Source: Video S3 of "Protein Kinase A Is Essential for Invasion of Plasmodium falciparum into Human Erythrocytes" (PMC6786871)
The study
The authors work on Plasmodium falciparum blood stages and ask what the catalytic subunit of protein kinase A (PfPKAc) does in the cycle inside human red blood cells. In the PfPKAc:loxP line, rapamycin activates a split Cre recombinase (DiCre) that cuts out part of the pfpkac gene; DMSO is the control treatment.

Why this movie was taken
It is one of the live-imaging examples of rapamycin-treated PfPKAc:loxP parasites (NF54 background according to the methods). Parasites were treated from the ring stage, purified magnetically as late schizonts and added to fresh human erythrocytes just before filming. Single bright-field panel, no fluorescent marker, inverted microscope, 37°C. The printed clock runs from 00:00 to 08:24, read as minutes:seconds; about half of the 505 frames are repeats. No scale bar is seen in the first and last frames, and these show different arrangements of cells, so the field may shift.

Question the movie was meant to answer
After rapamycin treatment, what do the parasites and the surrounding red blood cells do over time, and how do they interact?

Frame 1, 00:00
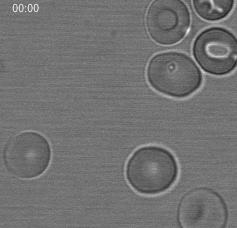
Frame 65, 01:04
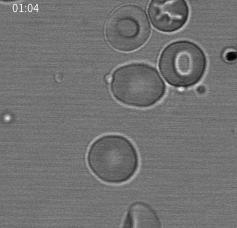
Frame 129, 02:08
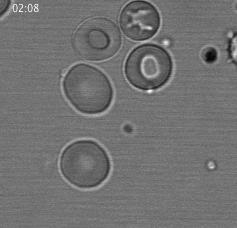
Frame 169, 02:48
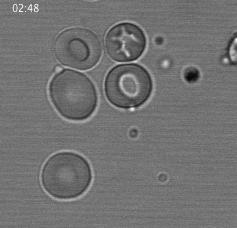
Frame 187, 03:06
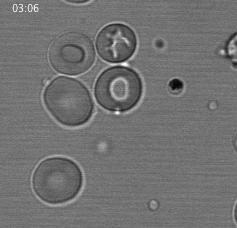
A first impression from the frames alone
Two merozoites hold for over eight minutes on quiet hosts while a neighbouring host is crenated. Seen: two merozoites stay with smooth hosts throughout, while the spiky cell is crenated when it enters view. From the notes, Movie S2 shows that cell buckling under several merozoites before crenating. Established: normal entry is over in tens of seconds, and PKAc-null merozoites can still deform and crenate hosts. Inference: the quiet hold may be an earlier arrest (no reorientation or discharge) distinct from the late block after host stimulation. Alternatively, crenation may need several parasites on one host, a dose effect.

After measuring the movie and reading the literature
Stuck parasites dent hosts without making them spiky
In one recording, three red cells each held a malaria parasite lacking protein kinase A for about eight minutes without becoming spiky, yet at least one of the three was visibly dented, and the spiky neighbour is the cell shown in the paper's other movie of the same field.

The deciding tests could not be run: these movies carry no calcium, junction or orientation marker, and no second rapamycin field is available. What follows is one recording of one egress.

After a schizont from the kinase-deficient culture bursts, some merozoites fasten to nearby red cells and do not enter. Of four uninfected hosts followed with a held merozoite, three stayed smooth and one crenated. In Movie S3, the oval and ring-dimpled hosts keep a merozoite in sampled frames from first to last. By robust roughness they sit near a merozoite-free bystander and below the crenated cell; a second, Fourier measure separates less well, reaching 1.73 for the oval host at the image border and 0.84 once for the ring host, against 1.82 or more for the crenated cell. The pale third host defeats both measures and is smooth by eye only.

The word 'quiet' fails for the best-seen host. Single frames show the membrane creased at 00:02 and indented at 00:31, and the source figure puts arrows on both. The pale host may crease too. Only the ring host remains close to quiet.

The crenated neighbour is no independent case beside Movie S2. S3 frame f is S2 frame f+28, with overlap correlation 0.95-0.99 at eight of eight times tested and 0.28-0.87 one frame either side. The spiky cell is S2's crenating cell, buckled at S2's start and spiky within about ten seconds. The passages I read do not mention the shared field.

Why hosts differ is untested. The paper already separates prolonged attachment (43.5%) from echinocytosis without invasion (5.7%) among 69 attached merozoites, and 10.2% of control merozoites also hold for long. Weiss et al. report attachment without crenation when PfRh5-basigin is blocked and crenation when AMA1-RON2 is blocked, so an earlier arrest is conceivable. Against it, Patel et al. find near-normal echinocytosis and junction-like attachment in PKAc-null merozoites, and 8-27% of normal invasions lack echinocytosis. Dose cannot be judged: there is one crenating cell, with several bodies over it that cannot be counted.

Verdict: the long hold is real in this recording and already shown in Fig. 4D iii and 4F. 'Quiet' is wrong for the oval host. Earlier arrest and dose stay open. The only new item is that S2 and S3 are one recording, which matters for counting cases but is not new biology.

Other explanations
Mechanisms below can overlap with the best explanation; probabilities are judgements.
(1) Earlier arrest, before discharge (about 25%). For: with PfRh5-basigin blocked, merozoites deform and stay attached without echinocytosis (at 20 ug/ml anti-basigin, 0 echinocytosis and 3 calcium signals in 128 attached merozoites), whereas AMA1-RON2 block still allows it. Against: Patel et al. found PKAc-null echinocytosis numbers like control, microneme secretion intact and junction-like attachment sites. The form 'never engaged the host' is contradicted for the oval host.
(2) Dose (about 15%). For: several bright bodies on or over the 1 crenating cell at S2 frames 1-5, one held merozoite on each smooth host. Against: 1 crenated cell only, uncountable in one focal plane; one parasite normally suffices (established knowledge; 1 merozoite, 1 host in Fig. 4D i).
(3) Host shape or membrane state (about 10%): hosts differ in shape; untestable here.
(4) Some merozoites not deleted, or damaged (about 10%): knockdown was 90-97%; single-parasite status unknown.
(5) Artefact of drift, focus or splicing: unlikely (under 3%) for the ring and oval hosts against the crenated cell; not excluded by measurement for the pale host.

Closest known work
Nearest: PMC6786871 (source; opened in passages plus Fig. 4): the same cells and the same outcome classes. PMC6530879 (Patel et al. 2019; opened in passages): PKAc-null merozoites deform and crenate hosts but do not enter, with electron-dense apical attachment; block placed after junction formation. It does not, in the passages read, compare held merozoites on smooth and crenated hosts. PMC4344246 (Weiss et al. 2015; opened in passages): long attachment without echinocytosis under basigin block, with echinocytosis under AMA1-RON2 block; uses inhibitors rather than PKA loss. Left as new: only the fact that S2 and S3 are one recording, a point about the data and not biology. Not opened, seen in search results only: PMC2816683, PMC4270784, PMC8183823.

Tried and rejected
First registrations, limited mainly to lags within 12 frames, gave no consistent match; the dark-body track gave lag 28, confirmed by raw correlation. Roughness of the pale cell is unusable. Not counted: a dark body at the edge of a lower disc in S3 around frames 251-332, which leaves the field; a second dark body near the pale host at S2 frames 240-410, possibly debris; the granular pigmented cell beside it. Merozoite dose per host could not be counted. Exact repeated frames: none.

